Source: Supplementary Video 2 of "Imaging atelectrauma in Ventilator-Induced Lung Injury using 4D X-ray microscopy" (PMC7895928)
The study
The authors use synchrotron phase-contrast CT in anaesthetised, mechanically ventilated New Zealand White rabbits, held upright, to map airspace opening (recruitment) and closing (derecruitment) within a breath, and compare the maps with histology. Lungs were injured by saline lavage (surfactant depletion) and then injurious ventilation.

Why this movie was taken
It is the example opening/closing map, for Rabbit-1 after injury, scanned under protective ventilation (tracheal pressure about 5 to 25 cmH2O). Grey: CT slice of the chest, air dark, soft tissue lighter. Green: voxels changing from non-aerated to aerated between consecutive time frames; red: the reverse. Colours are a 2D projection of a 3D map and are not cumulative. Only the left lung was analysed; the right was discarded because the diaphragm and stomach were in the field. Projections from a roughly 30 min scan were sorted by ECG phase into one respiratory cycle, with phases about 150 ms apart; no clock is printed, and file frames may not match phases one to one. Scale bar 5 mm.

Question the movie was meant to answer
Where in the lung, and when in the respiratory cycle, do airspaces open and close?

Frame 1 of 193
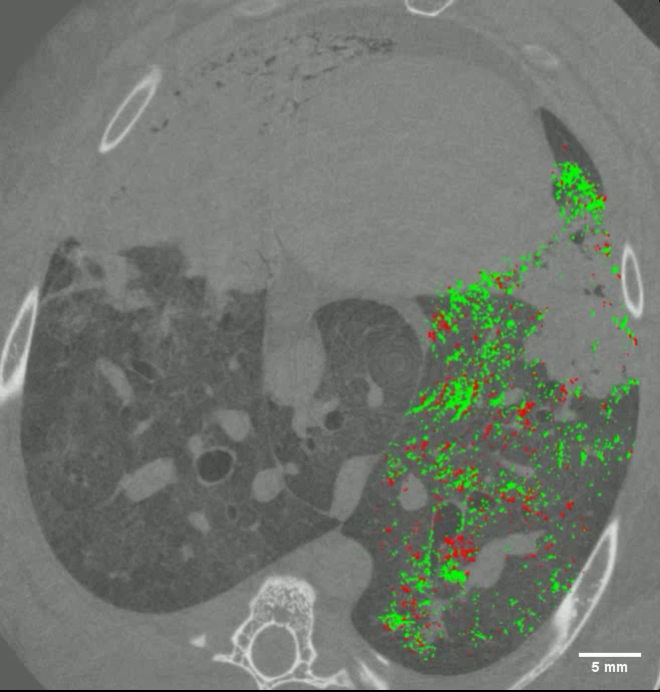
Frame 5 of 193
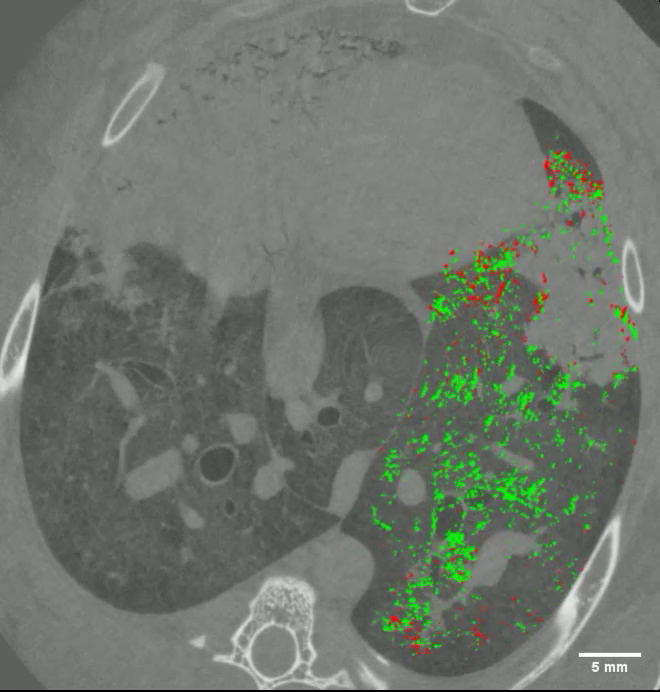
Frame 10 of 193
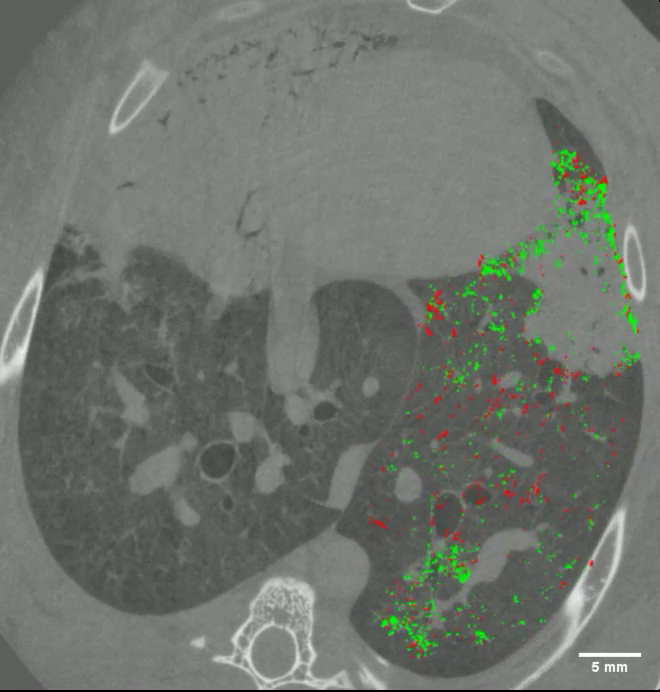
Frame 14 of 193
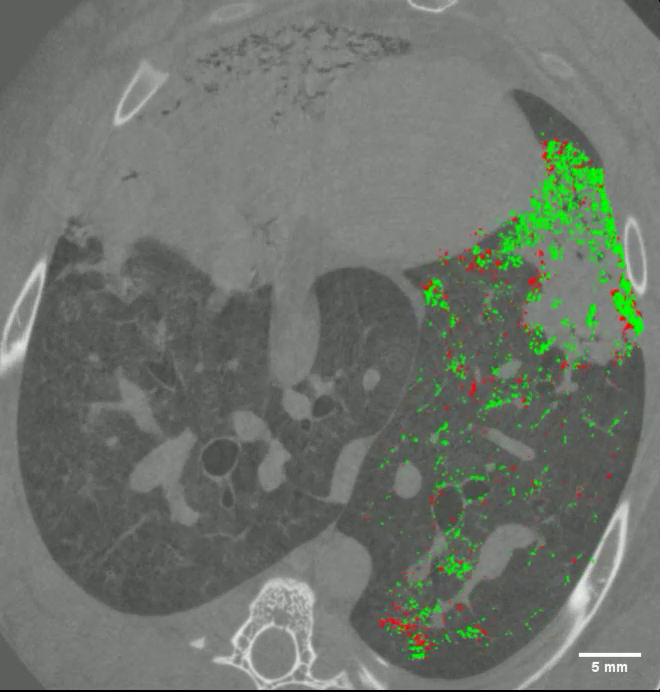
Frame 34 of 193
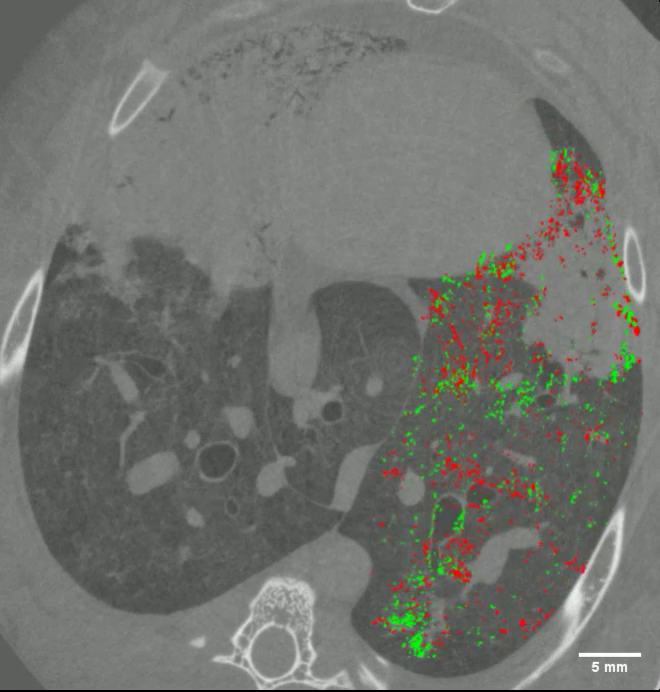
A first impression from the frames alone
Opening and closing alternate every phase, at what is probably heart rate, on top of the single ventilator cycle. Seen: the patch beside the mediastinal border is mainly closing at frame 10, opening at 14, mixed at 17, opening at 22, closing at 28 and opening at 33. The zone just dorsal to the dense mass opens at 34, closes at 39 and opens again at 44. The notes record a diaphragm border that swings with the same two-phase period. Known: two phases are about 300 ms, a plausible rabbit heartbeat. Inference: the maps sample each beat only about twice, so every consecutive-phase difference compares opposite parts of the beat, and the published metric mixes breath-driven and beat-driven change. If even part of this is real gas movement, some units are stressed several times per breath. If none is, opening and closing counts at low volume are inflated.

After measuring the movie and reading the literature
Heartbeats probably contaminate within-breath lung collapse maps
In one ventilated rabbit the organ border beside the injured lung swings by about 0.4-2.7 mm twice per heartbeat sampling cycle, and the maps of airspaces opening and closing flip in step with it late in expiration, although whether airspaces truly reopen with each beat was not shown.

The deciding tests could not be run: there is no ECG trace, no 3D volume and no breath-hold series. What follows is one rabbit, one scan and one reconstructed breath of 12 maps, looped.

Lung beside the heart is moved by two pumps, ventilator and heart. Does the flicker in the opening/closing map come from the heart?

The alternation is partly there. Four of the reader's six patch frames hold, and three of three hold dorsal to the dense mass. The whole map zigzags over steps 8-12. But over 224 lung bins alternation is no stronger than in shuffled order (p=0.37), so 'every phase' is too broad.

The unmarked CT of the same scan gives a clock. In four of six columns, the dome bordering the lung reverses direction at all 12 steps, by 0.4-2.7 mm; the spine does not. Liver brightness is steady. Methods, read afterwards, say that phases were reconstructed at each QRS and 150 ms later, for a 300-350 ms beat. Two samples per beat is how the data were made; that odd steps are systole is inferred.

Does aeration change? After in-plane registration, mass grey alternates at steps 8-12 under two methods. Dorsal to the mass, grey agrees in sign with the map at 12 of 12 steps, including the four that oppose the ventilator, though two of those are tiny. Against this, ventral-medial grey does not alternate while its map flips. This is one slice, so through-plane motion and blood volume remain open. The order of opening also flips between early and late breath while the border keeps its order, which I cannot explain. Comparing phases two apart removes the zigzag, but would do so whatever the cause.

Unequal intervals (150 and about 180 ms) exaggerate even steps but cannot reverse sign.

The paper plots the zigzag for Rabbit 1 in Fig. 5; Rabbit 5 has one too, and Rabbits 2-4 and the control do not clearly. It explains mixed opening and closing by time-dependence and avalanches. Heart-driven lung expansion is known in mice (PMC5862895). What is left as new is its probable leakage into a recruitment metric.

Conclusion: cardiac motion very likely moves the lung base in this scan, and probably contributes to its late-expiratory fractions. Reopening with each beat is possible, but untested. The large inspiratory opening and early expiratory closing around the mass follow the breath. Cardiac-matched 3D maps across several beat phases, with ECG, would decide.

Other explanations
1. REGISTRATION OR OUT-OF-PLANE RESIDUE OF CARDIAC MOTION. For: the paper says registration lacks one-voxel precision and is artefact-prone at vessels, airways and lung boundary; the ventral-medial map flips without matching grey change. Against: registered grey follows the map dorsal to the mass and alternates in the mass, though in one slice, where through-plane motion can also do this. About 50% that it makes most of the two-step marks.

2. REAL BEAT-DRIVEN CHANGE IN AERATION. For: grey in the two regions above; in-plane area alternates in steps 8-12 (ventral zone -5.1, +1.6, -4.5, +3.5, -4.5%), more ventrally (two-step amplitude 3.1-3.7%) than dorsally (0.7%); cardiogenic expansion is known in mice. Against: ventral-medial grey does not alternate; blood volume not excluded; order flips early. About 30% that true opening and closing per beat is an appreciable part.

3. UNEQUAL INTERVALS (150 against about 180 ms). Follows from the Methods; even steps carry more change late. Against: it cannot reverse sign, and the rate-corrected zigzag remains (-59.8, -7.8, -43.3, +7.6, -25.6). Minor.

4. TIME-DEPENDENT AVALANCHES (the authors' view). Explains opening and closing together, and fits the weak pooled alternation; does not explain odd/even border motion. A real background, not excluded as the cause of the patch flips.

5. PHASE-DEPENDENT GREY LEVEL. Liver core two-step amplitude 0.18 grey levels. Under 5%.

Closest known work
Nearest: PMC5862895 (Dubsky 2018; passages opened). Synchrotron imaging of ventilated mice; the heartbeat moves and expands lung tissue, near the heart by a similar maximum to ventilation, with pendelluft. Same: heart-local, beat-rate lung deformation on top of ventilation. Left as new: its appearance, probable rather than proven, as alternating marks in a consecutive-frame opening/closing metric in one lavaged rabbit.

PMC8942151 (Cercos-Pita 2022; opened): same synchronisation in rats at 78 time points per breath; notes strong cardiac-induced deformation and vessel pulse waves. Differs: strain in healthy lung, no opening/closing metric.

PMC13156363 (Bayat 2026 review including original authors; passages opened): repeats the within-tidal result with the viscoelastic and avalanche explanation; no cardiac confound in the section read.

PMC8355819 (4DCT in injured pigs): abstract opening seen only.

My 10 searches, of open titles and abstracts, found no paper on heartbeat contamination of recruitment maps or beat-driven opening and closing in lavaged lung.

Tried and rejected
- 'Every phase, everywhere': coarse-bin permutation test, p=0.37. It has low power with 12 time points, and a two-step harmonic is blind to an order that flips mid-breath.
- Simple heart compression across the whole breath: early bins 115/224, and the patch runs in the opposite order early.
- Vessel pulsation as a clock: tracking failed for 2 of 3 vessels; the third had no two-step area component (0.67 px against 105 for breathing).
- Border at all columns: 2 of 6 did not reverse every step. First measurement was clipped and redone.
- 2D thresholded opening/closing at lag 1 and 2: too noisy, displacement up to about 11 px.
- Two-apart differences and beat sums: smooth, but smooth by construction, so not evidence.
- Fig. 5 values for other rabbits were read by eye: qualitative only. Rabbit 1's two-step share of net power there is only 5.6%, Rabbit 5's 1.8% (its zigzag lies in the next harmonic, 15.1%).

